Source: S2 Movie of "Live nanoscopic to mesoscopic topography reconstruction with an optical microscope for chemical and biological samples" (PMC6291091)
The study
The authors develop Wet-SEEC, a label-free reflection (interference) microscopy mode using anti-reflective coated coverslips ("wet-surfs") to image and measure films of about 1-500 nm under liquid, and apply it to polymers, proteins and living cells.

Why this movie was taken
It applies the method to live cells on a patterned surface. Human effector primary T lymphocytes, expressing the integrin LFA-1, are on a wet-surf printed by light-induced molecular adsorption with stripes about 20 µm wide of ICAM-1, the ligand of LFA-1. Between them are antifouling stripes (PEG coating in the caption; BSA in the main text). There is no staining. Single grey-level view: printed ICAM-1 is the brighter band, non-patterned surface is the darker grey, and zones of close cell-substrate adhesion are black. The small, very bright elongated object is not identified in the paper. The printed clock runs from 00:00 to 08:15 min; 100 frames, so about 5 s apart. Scale bar 10 µm.

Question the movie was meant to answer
How do the T cells adhere and move relative to the printed pattern?

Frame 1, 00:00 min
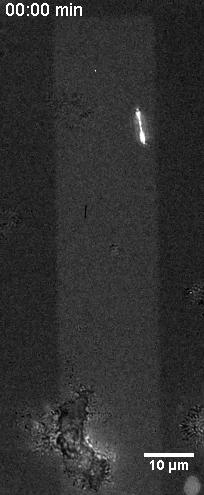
The system is a human effector T lymphocyte crawling on its integrin ligand. LFA-1 on the cell surface binds printed ICAM-1. In T cells generally, activated LFA-1 couples through talin to actin: polymerisation pushes a thin lamellipod forward, bound integrins give it traction, and myosin contraction helps peel off the trailing uropod. The stripe, about 20 µm wide, tests whether ligand alone decides where cells grip and travel, since the flanking antifouling surface should offer LFA-1 almost nothing to hold. Interference contrast reports membrane-substrate distance, so the darkest zones mark close adhesion.

At the start, one cell is already attached at the stripe's left border. Its dark, irregular contact zone, roughly 20 µm long, lies mainly on ICAM-1, which fits LFA-1-dependent adhesion. The part overhanging the antifouling side gives only speckled contrast without a solid dark footprint, so it is probably held above the surface. The patchy contact suggests uneven gripping, but a single frame cannot reveal front, rear or direction. Rosette-like speckles on both surfaces have no dark footprint or cell outline, so they are more likely debris or optical blemishes than hovering cells. Most of the stripe ahead is unoccupied by cells, but it already carries a sparse trail of fine specks just in front of the cell, a fine dark rod and the unidentified bright object; marks like these should not later be credited to the cell.

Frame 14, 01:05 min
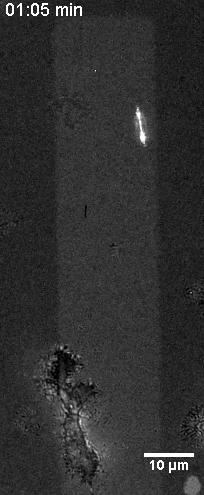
The T cell has polarised and begun crawling along the stripe, so front and rear can now be told apart. Its leading end advanced about 9 µm in 65 s, but in bursts: roughly 6 µm between 00:20 and 00:40, at nearly 20 µm/min, then a stall of about 20 s, and another 2 µm in the last 5 s. The trailing end barely moved, stretching the cell to nearly 30 µm with a narrow waist.

The side extension over the antifouling surface withdrew within about 20 s, before most of the advance. It left no solid dark footprint, supporting the idea that it lacked firm LFA-1 anchorage. The front then grew along the ligand border. During the stall it probed sideways and split into two lobes, one hugging the border and one farther onto ICAM-1. Their cores are now the darkest parts of the cell, showing close new contact, probably where actin-driven protrusions engage fresh ICAM-1. The front moves again just as its core darkens, consistent with new grip restoring traction. Speckled membrane at the border still probes outward. The greyer rear suggests looser contact, yet it lags, so residual adhesion or slow myosin-driven retraction probably holds it back.

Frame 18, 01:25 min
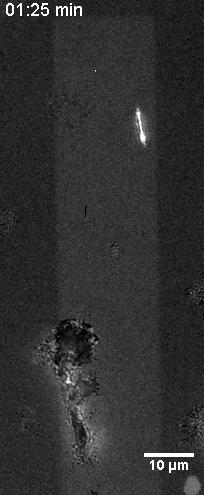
The T cell is now moving its whole body: its front gains about 5 µm in 20 s, twice its earlier average speed, and its rear follows by a similar distance, so its length stays near 30 µm. Both ends move fastest in the last 5 s or so, as if rear release and front advance were coupled, though which drives which cannot be told.

The two front lobes have met different fates. The leading one widens into a broad, dark pad about 8 µm across, expanding onto ICAM-1, while its border side only sends speckled, poorly attached membrane over the antifouling surface. The second lobe stays in place and turns greyer, so its grip is probably loosening as protrusion concentrates in the winner. Bright contrast just behind the pad suggests membrane lifted off the ligand. The tail narrows to a thin dark strip, so some close contact remains there, probably resisting myosin-driven retraction.

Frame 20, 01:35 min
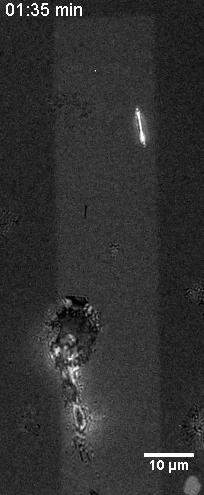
The T cell speeds up at the front while its tail end stays put. The leading edge gains about 4.6 µm in 10 s, evenly over both halves, or nearly twice its previous pace. The cell stretches from about 29 to 33 µm, so the paired front and rear advance of the last interval has not continued.

A new very dark contact, about 5 µm wide, forms at the tip on ICAM-1. Bright gaps partly separate it from the older pad, suggesting that the lamellipod touches down ahead, with raised membrane between. The main pad turns greyer and bright patches spread through its back, so close contact is probably being released there as the cell body moves over it.

The losing lobe shrinks within 5 s, then disappears into a thin neck, confirming its retraction. The tail's dark strip shortens into a small bright-rimmed island, while fine dark streaks mark the rear tip, possibly retraction fibres still held by LFA-1. Over the antifouling side, membrane remains speckled, without solid contact.

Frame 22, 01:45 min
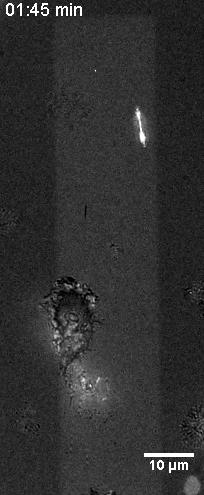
The T cell finally releases its rear, ending the stretch of the last interval. In the first 5 s the bright-rimmed island and dark streaks at the tail lose contact, and the tail end recoils roughly 10 µm. Such a rapid jump suggests that stored tension and myosin contraction overcame the last strong LFA-1 bonds, perhaps after enzymes such as calpain 2, which turns over rear LFA-1 adhesions in T cells (PMC2994845), had weakened them. By the end, the firmly apposed footprint is only about 20 µm long and tapers to a point. Behind it, the rear becomes a diffuse bright patch displaced toward the stripe's interior, probably a uropod lifted off ICAM-1, as is common in effector T cells on this ligand (PMC8058417). A thin dark streak at its trailing end by 01:45 suggests that a fibre may still tether it.

The front does not surge on release: it advances about 2 µm in each 5 s, slightly slower than before, so tail tension was probably not its main limit. The tip contact first joins the older dark pad, then bright gaps reappear behind a new scalloped rim, supporting repeated touchdown and partial lifting. Close contact fades through the cell's rear half. A short membrane spike crosses the border but gains no solid antifouling contact.

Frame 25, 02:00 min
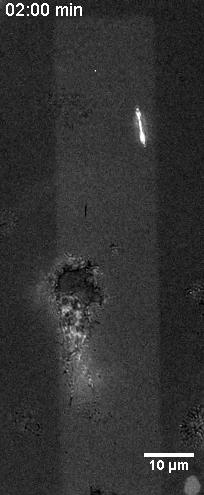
The T cell now gathers its close contact into a single pad at the front while most of its rear rides lifted off the ICAM-1. The scalloped rim fills in within 5 s as a ragged, very dark band. By 01:55 the band merges with the older contact into a compact pad, probably as LFA-1 bonds and flattening membrane close the gaps between touchdowns. The pad then greys slightly, so its apposition may already be loosening, with fresh speckled membrane ahead of it.

The front gains about 4.5 µm in 15 s, slowing slightly after the first 5 s. A pointed side protrusion extends onto the stripe's interior, then blunts. On the other side, solid contact stops near the ligand border, with only speckled membrane and a diffuse haze beyond.

Behind the pad, bright patches replace contact, and the uropod narrows and draws into line with the body. The dark streak near its tail stays fixed on the stripe, probably a retraction fibre that still tethers it.

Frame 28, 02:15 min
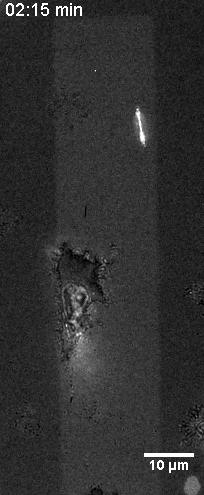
The T cell keeps its front-only grip but loses speed: the dark leading edge gains about 3.5 µm in 15 s, with progressively smaller steps. Fresh contact first darkens the whole front of the pad. The centre then greys, leaving the darkest apposition along the leading rim and interior flank, consistent with new LFA-1 engagement ahead while older contact loosens.

A pointed corner on the interior flank stays nearly fixed as the front advances, stretching the pad into an angular sheet, probably because adhesion anchors it there. Along the ligand border the footprint is almost straight; only speckled membrane and haze cross it.

Behind the pad, the lifted patches consolidate into a smooth, ringed contour about 5 µm wide that moves forward. It could be arched membrane beneath the cell body or nucleus, though interference contrast cannot distinguish these. The hazy uropod follows by roughly 3 µm, while the dark streak remains behind, joined by a faint dotted line: probably a retraction fibre or deposited membrane.

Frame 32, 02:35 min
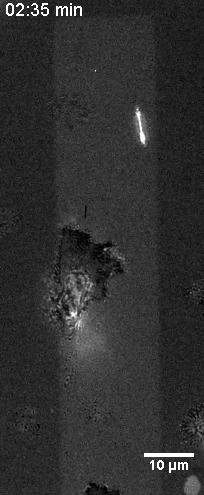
The T cell broadens its grip toward the stripe's interior while still moving forward. The leading edge gains about 3.5 µm in 20 s, mostly after the first 5 s, and the interior flank grows about 4 µm sideways. From 02:25, close contact darkens along that flank into a lobe edged by bright, ruffled membrane, probably actin-driven protrusion recruiting fresh ICAM-1. Along the ligand border, solid contact gains no ground; only speckled membrane crosses.

The anchored rear corner barely moves. It briefly sends out a thin spike, which is gone by 02:30, either a filopodium or a retraction fibre.

The rear is pulled in by about 5 µm, mainly after 02:25. The dark trailing streak and the dotted line joined to it are lost over the same period, which supports a fibre losing its grip. Part of the faint speckling left on the stripe was there before the cell arrived, so it cannot all be cell residue. The ringed contour moves forward and breaks into patches, so the arch was not a stable structure.

Farther back on the stripe, a small dark contact at the limit of view widens from about 2.5 to 6.5 µm, probably another T cell's front spreading on ICAM-1.

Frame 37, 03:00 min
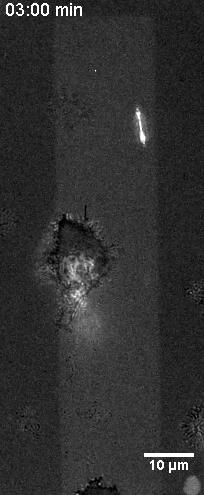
The T cell abandons its sideways lobe and turns back to travel along the stripe. Until 02:50 the lobe holds or pushes slightly farther onto ICAM-1 while the front nearly stalls. The lobe then withdraws about 3-4 µm, mostly in the last 10 s, just as the front makes most of its 2 µm gain. The timing suggests that two protrusions compete for actin or membrane, as with the earlier lobe. Ligand lies under both, so ICAM-1 alone cannot have picked the winner.

The anchored rear corner lets go between 02:40 and 02:45, and that margin becomes oblique. The pad greys, then darkens again along its leading and border-side rim. From 02:45, speckled membrane bulges about 3 µm over the antifouling surface, yet solid contact still stops near the border.

The raised, patchy region shifts roughly 5 µm forward, while the narrow rear tip hardly moves and stretches into a neck, so some tethering probably persists. Farther back, the second contact enlarges slightly.

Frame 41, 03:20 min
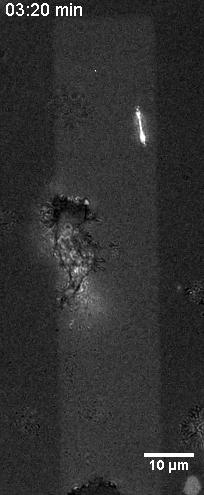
The T cell rebuilds its grip at the front and abandons much of the old pad. A narrow, speckled protrusion first reaches about 2 µm ahead along the ligand border. By 03:10 its base has darkened into close contact, and by 03:15 it has spread toward the stripe's interior as a blunt pad. The whole front then advances another micrometre or so, ending about 7 µm wide with its darkest apposition at the rim. This order, probe, attach, widen, fits actin-driven protrusion stabilised by LFA-1 on fresh ICAM-1. The pad covers the fine dark rod without moving it, so the rod is probably stuck to the surface.

The former interior flank retreats after 03:10, leaving short dark spikes, probably retraction fibres. Patchy, raised membrane replaces contact behind the pad, and the tail end is drawn forward roughly 4 µm, mostly after 03:05. Fringes along the border side at 03:15 suggest membrane sloping away from the surface; the bulge there then shrinks, leaving speckled membrane mainly beside the new front. Farther back, the second contact widens slightly.

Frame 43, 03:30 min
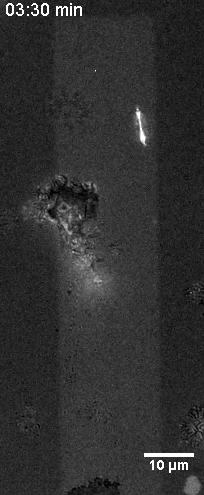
The T cell broadens its front grip and then releases its tethered rear. The leading edge gains about 1.5 µm in the first 5 s and 2.5 µm in the next. Close contact first spreads toward the stripe's interior, widening the pad from about 7 to 9-10 µm. By 03:30 scalloped membrane lies ahead of the darkest rim, while the pad's centre greys, consistent with repeated touchdown ahead and loosening behind.

The forked dark contact at the tail persists at 03:25 but is gone 5 s later. The lifted uropod then lies deeper over the stripe, as if tension pulled it free; only specks mark its old hold. Front acceleration coincides with this release, so tail drag may have mattered here, though causality is unproven.

A small ringed contour moves forward with the front, probably membrane arched under the cell, while the dark rod beneath stays fixed. Speckled membrane overhangs the antifouling side farther, to about 7 µm, yet solid contact still ends near the border. Farther back, the second contact turns patchier without advancing.

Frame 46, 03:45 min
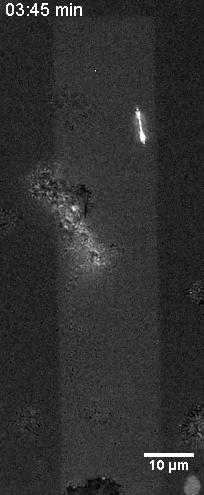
The T cell loses most of its close grip on ICAM-1 and swings its front across the ligand border. By 03:35 its broad pad has split into a border-side and an interior lobe, with greyer, lifted membrane between. By 03:40 both have shrunk, and by 03:45 only a dark patch about 3-4 µm wide remains, on ICAM-1. New protrusion evidently failed to replace the contacts being released.

After 03:35 the speckled membrane gains little along the stripe but spreads roughly 2 µm farther past the border, without a solid footprint. Traction on ligand there can hardly explain this direction. Effector T cells can swim beside an antifouling surface without adhering (PMC8058417), so actin flow probably keeps pushing membrane where LFA-1 has nothing to hold.

The lifted uropod is still drawn forward, by about 4-5 µm, so the rear follows even as front grip fails, probably by myosin contraction. A dark streak appears behind it, drifts rearward and is gone by 03:45, perhaps a detached fibre. The uncovered rod has not moved, supporting a surface-bound object. Farther back, the second cell's contact fills in more evenly without clear advance.

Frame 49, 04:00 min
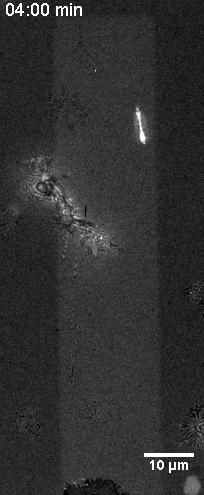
The T cell gives up its last broad contact on ICAM-1 and moves its front body over the ligand border. The interior patch shrinks beside the fixed rod by 03:50 and is gone by 03:55. Meanwhile a compact dark zone, about 3 µm wide, appears at or just beyond the border, the first such zone there. By 04:00 it has become a ring with a grey centre inside concentric fringes, suggesting a curved underside, perhaps the cell body, close to the surface. Firm LFA-1 adhesion would more likely stay uniformly dark, so this probably reflects proximity or weak, nonspecific contact.

Speckled membrane at the front gains roughly 1.5 µm, still without spreading into a pad. A thin spike, about 3 µm long, reaches back onto ICAM-1 by 04:00, either probing or a retraction fibre.

The uropod follows by about 2-3 µm, and the mid-body narrows. Dark streaks and trailing dotted lines emerge along the rear, probably retraction fibres under tension, so some hold on the ligand persists. The second cell's contact widens slightly.

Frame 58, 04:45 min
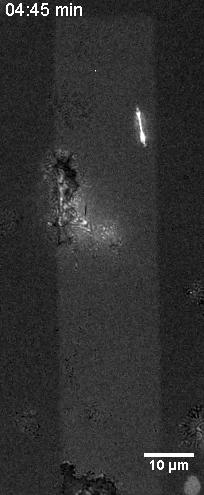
The T cell abandons its excursion over the antifouling surface and re-establishes its front on ICAM-1. The dark ring is gone by 04:10 without becoming a pad, supporting proximity or weak contact rather than firm adhesion. Haze and sparse dark specks reach roughly 9 µm past the border at 04:20, probably lifted membrane still probing. The specks are gone by 04:30, and the haze has faded by 04:40.

Meanwhile small contacts sprout on the ICAM-1 side. After 04:30 they spread along the border, and by 04:45 they form a very dark pad about 4-5 µm wide. The front gains roughly 5 µm in those 15 s, so renewed LFA-1 engagement probably restored traction where actin alone had none.

A mid-body lobe at the border appears by 04:10, then shrinks to dark spikes, probably retraction fibres. The uropod hardly moves, bending the cell into an L-shape. Farther back, the second cell pushes a narrow contact about 3 µm forward along the same border.

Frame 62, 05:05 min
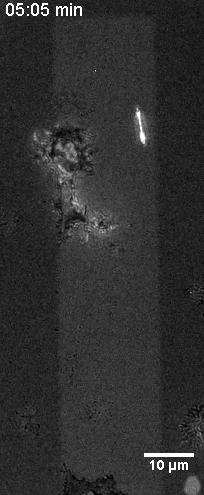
The T cell expands its renewed front into a broad grip on ICAM-1, pulling away from a rear that remains held. The leading edge gains about 5 µm in 20 s, least in the last 5 s. Close contact first spreads along the front and toward the stripe's interior, forming a dark arc by 04:55, consistent with actin-driven protrusion engaging LFA-1 on fresh ligand. The pad then fragments, and by 05:05 dark contact, about 8 µm across, surrounds a lifted centre. Speckled membrane reaches about 4 µm over the antifouling surface without a solid footprint.

The mid-body thins into a neck as the uropod shifts only slightly, keeping the L-shape. From 05:00 a dark crescent appears where the two arms meet, beside the fixed rod. Tension may press membrane down there, or LFA-1 may re-engage; either could delay rear release.

Farther back, the second cell's narrow protrusion withdraws to a thin spike, so its probe along the border did not stabilise.

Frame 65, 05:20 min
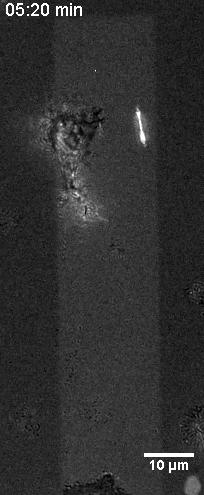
The T cell steers its grip toward the stripe's interior while loosening the hold that kept its rear bent. The leading edge gains about 3.5 µm in 15 s. By 05:10 close contact has darkened along the front and interior flank, and by 05:20 it reaches a pointed corner roughly 2 µm deeper onto ICAM-1, while the flank behind it withdraws. Actin-driven protrusion is probably recruiting fresh LFA-1 bonds there as older ones fail. Speckled membrane reaches slightly farther over the antifouling surface by 05:15, then partly retreats without a solid footprint.

The dark crescent at the bend shrinks toward the neck and is almost gone by 05:20, so it was a transient hold. As it and the border-side contacts fade, the L opens into an oblique tail: the lifted uropod moves about 2 µm forward and 1-2 µm back toward the border, into line with the neck, consistent with tension realigning it. A faint trailing line at 05:10, probably a retraction fibre, soon disappears.

Farther back, the second cell withdraws its border-side edge and raises a small interior lobe, swapping one probe for another.

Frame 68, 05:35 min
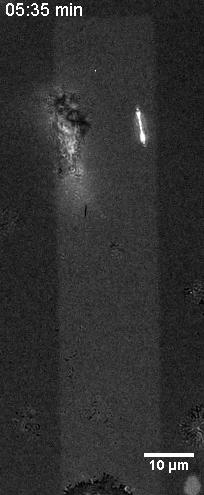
The T cell drops its interior-directed grip and pulls its rear free of its last visible fibre, turning back along the stripe. At 05:25 close contact still darkens on the interior flank, which pushes up to 1 µm farther with bright, ruffled edges. That flank then withdraws about 3-4 µm, while a smaller contact darkens at the border-side front and the leading edge gains roughly 3 µm, mostly after 05:25. As with the 03:00 lobe, one protrusion grows as its rival collapses, probably through competition for actin or membrane. Speckled membrane over the antifouling surface also retreats toward the border.

The thin fibre at the tail tip persists at 05:25 and is lost by 05:30. The speckled rear then pulls forward about 8-9 µm in total, leaving only diffuse haze around the uncovered, fixed rod. This fits failure of one LFA-1 tether, with myosin contraction drawing in a lifted uropod; the part of the rear nearer the body may still be held.

Farther back, the second cell spreads its small interior lobe into a broader, rounded front contact without clear forward gain.

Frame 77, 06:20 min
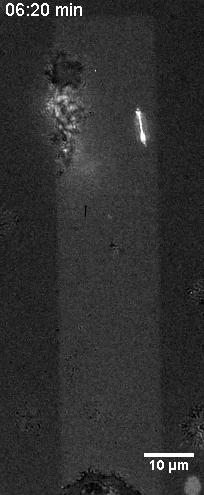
The T cell re-extends along the ICAM-1 border and rebuilds a compact front grip. Close contact on the interior flank breaks up by 05:40, while the border-side front advances about 5-6 µm by 05:50, confirming that this protrusion won. The cell makes this run with almost no very dark contact, so looser apposition or a thin front must give enough traction. The leading edge then slows, and a thin, fan-like front with side arms at 06:00 fills into a dark wedge, then by 06:20 a fairly uniform pad 6-7 µm wide. This fits actin-driven spreading consolidated by new LFA-1 bonds. The pad lies mainly on ICAM-1, its ragged dark edge crossing the border by only about a micrometre.

The tail end hardly moves, so the cell stretches into a narrow strand, probably held by residual adhesion. Fine marks that show along the narrowed interior flank near 06:00 lie over specks present before the cell came, so they are not good evidence for retraction fibres. By 06:20 bright, raised patches gather and widen behind the pad, probably as the cell body moves forward over loosened contact.

Farther back, the second cell broadens its contact slightly, with its dark rim surrounding a greyer centre.

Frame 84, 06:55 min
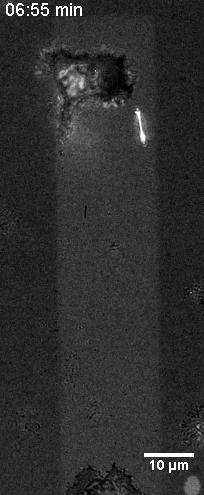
The T cell turns nearly a right angle and spreads its grip across the ICAM-1 stripe. After 06:25 the pad's interior side extends roughly 9 µm, while the front along the stripe gains only about 1 µm. Bright ruffles edge the growing lobe, and close contact darkens behind them, probably as actin-driven protrusion recruits LFA-1 to fresh ligand. By 06:55 the darkest apposition lies at the interior end. Unlike the earlier collapsed interior lobes, this one now dominates, so the border does not hold the cell to a fixed path. The antifouling side gains only speckled membrane and ragged edges.

Raised patches move about 4-5 µm forward into the older, border-side half of the pad, which loses contact, probably as the cell body follows. The tail end stays put until 06:30, then pulls in by about 5-6 µm and thins along the border, consistent with loosening adhesion and myosin contraction.

Farther back, the second cell's rounded front splits into two pointed lobes and gains roughly a micrometre.

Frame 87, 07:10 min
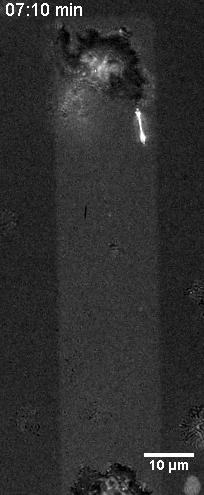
The T cell fans its grip across the ICAM-1 stripe and releases the old border-side contact. In 15 s its interior edge gains about 2-3 µm, mostly by 07:05, nearing the far ligand border. Its front gains about 4-5 µm along the stripe, which brings it within about 3 µm of where the print itself ends. The sharp turn thus opens into a broad, oblique advance. Close contact concentrates in a dark arc along both advancing edges as the pad behind greys, consistent with actin-driven protrusion engaging LFA-1 on fresh ligand while older bonds fail.

The tail's dark strip along the border breaks into specks by 07:00, and the lifted, hazy uropod then swings inward. Raised patches also shift about 5 µm toward the stripe's interior, probably as the cell body follows the new front.

Ragged membrane probes the antifouling side until 07:05, then largely withdraws; by 07:10 a narrow dark arm stands just inside the border instead, fitting ligand-dependent stabilisation.

Farther back, the second cell rounds its pointed lobes and shifts sideways by 1-2 µm as raised patches appear behind its rim.

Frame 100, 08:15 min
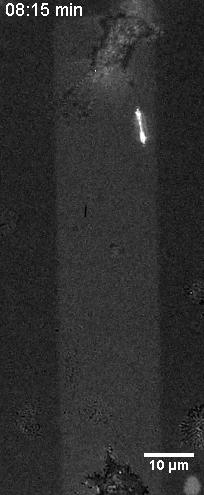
The T cell reaches the end of its ligand and then loses most of its close grip. Until 07:30 it still advances, gaining roughly 3 µm along the stripe to bring its dark front to the printed end of the ICAM-1, while its interior edge comes within about 1 µm of the far border. The old border-side flank withdraws, so protrusion and contact crowd into the far corner of the print.

From 07:30 the firm front stalls and stays within about a micrometre of that end for the remaining 45 s. The footprint shrinks; by 07:55 only a thin dark rim remains, and by 08:15 the contact is mostly grey. As at 03:45, release outpaces new LFA-1 engagement, and here a lack of ligand ahead is a likely reason, although timing alone does not prove it. A ragged arm crosses the far border by about 1 µm without a solid footprint; haze beyond the print's end is probably lifted membrane still probing.

The tail is drawn into an oblique, dark-streaked taper, then pulls forward. Most specks it uncovers were on the surface before it arrived; one small dark spot left behind its flank from about 07:50 is new, perhaps a retraction fibre or shed membrane.

Farther back, the second cell's front sharpens into a spike reaching about 3 µm forward on ICAM-1 as its flank withdraws.

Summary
A T cell crawls by pushing out an actin-driven front, gripping ICAM-1 through LFA-1, and peeling off its rear. Here interference contrast shows only membrane-surface distance; the molecular steps are inferred from other work. The cell polarised by 01:05 and advanced about 75 µm along the stripe in 8 min. It averaged roughly 9 µm/min, in bursts and stalls, somewhat below the 13-17 µm/min reported for T lymphoblasts on ICAM-1 (PMC2994845). Its front repeatedly probed with speckled membrane, darkened into close contact, widened, then greyed as contact loosened behind. The rear moved in jerks: its tail recoiled about 10 µm by 01:40 and released again at 03:30 and 05:25-05:35, probably by myosin and front traction pulling against residual adhesion. From about 02:00 the cell often rode on a front pad with its uropod lifted, as effector T cells often do on ICAM-1 (PMC8058417). Very dark contact was almost absent from about 03:35 to 04:40, when the front strayed over the antifouling border, and was rebuilt on ICAM-1 by 04:45. After 06:25 the cell turned across the stripe and made its largest pads. At 07:30 its front reached the printed end of the ligand, stalled, and contact faded. A second cell behind it probed and spread, advancing only about 6-8 µm.

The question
The movie answers it partly. For the tracked cell, firm adhesion follows the print: broad dark pads form on ICAM-1 (02:30, 03:30, 06:55-07:30). About 97% of the darkest contact, summed over the movie, lies inside the stripe, and nearly all the rest within a micrometre of its borders. A less dark, compact zone just past the border around 03:50-04:00 was transient. The visible contact of the second cell also stays on the stripe. Membrane crosses freely but stays speckled, and the cell returns to ligand by 04:45. The stripe therefore confines firm grip better than it confines the cell. Travel runs mostly along the stripe, but the turn after 06:25 shows that ligand does not fix the path within it, and the final stall suggests that the print's end limits advance. One well-tracked cell, with no LFA-1 block or unprinted control, cannot establish LFA-1 dependence.

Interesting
1. Rival front lobes: one lobe grew as another collapsed (01:25, 03:00, 05:35), although both could reach ICAM-1. They may compete for actin or membrane tension; in neutrophils, tension raised by one front suppresses secondary fronts (PMC4900667). Confidence is moderate: the pattern recurs, in one cell. Test with live actin and membrane-tension probes, and by locally activating Rac in one lobe.

2. Grip lost without stopping: very dark contact vanished around 03:45-04:00, yet the front still crept and the uropod followed; at 05:40-05:50 the front ran 5-6 µm along ICAM-1 with almost none. Weak or hidden contacts may suffice, contraction may carry the body, or membrane flow may propel it, since effector T cells can swim beside antifouling surfaces (PMC8058417). The loss is clear; its cause is uncertain. The loss after 07:30 differs, because it begins at the print's end and stops the front, which fits ligand shortage. Test with traction-force imaging, LFA-1 blockade and longer stripes.

3. Rear tethers: dark streaks and dotted lines held behind the tail, then vanished (01:45-02:30, 03:55-04:45). They may be retraction fibres that set release timing. Lasting residue is doubtful, because most specks left in the cell's wake were already on the surface. Confidence is low to moderate. Test by labelling membrane and LFA-1, cutting tethers by laser, and inhibiting myosin or calpain 2, which turns over rear LFA-1 adhesions (PMC2994845).

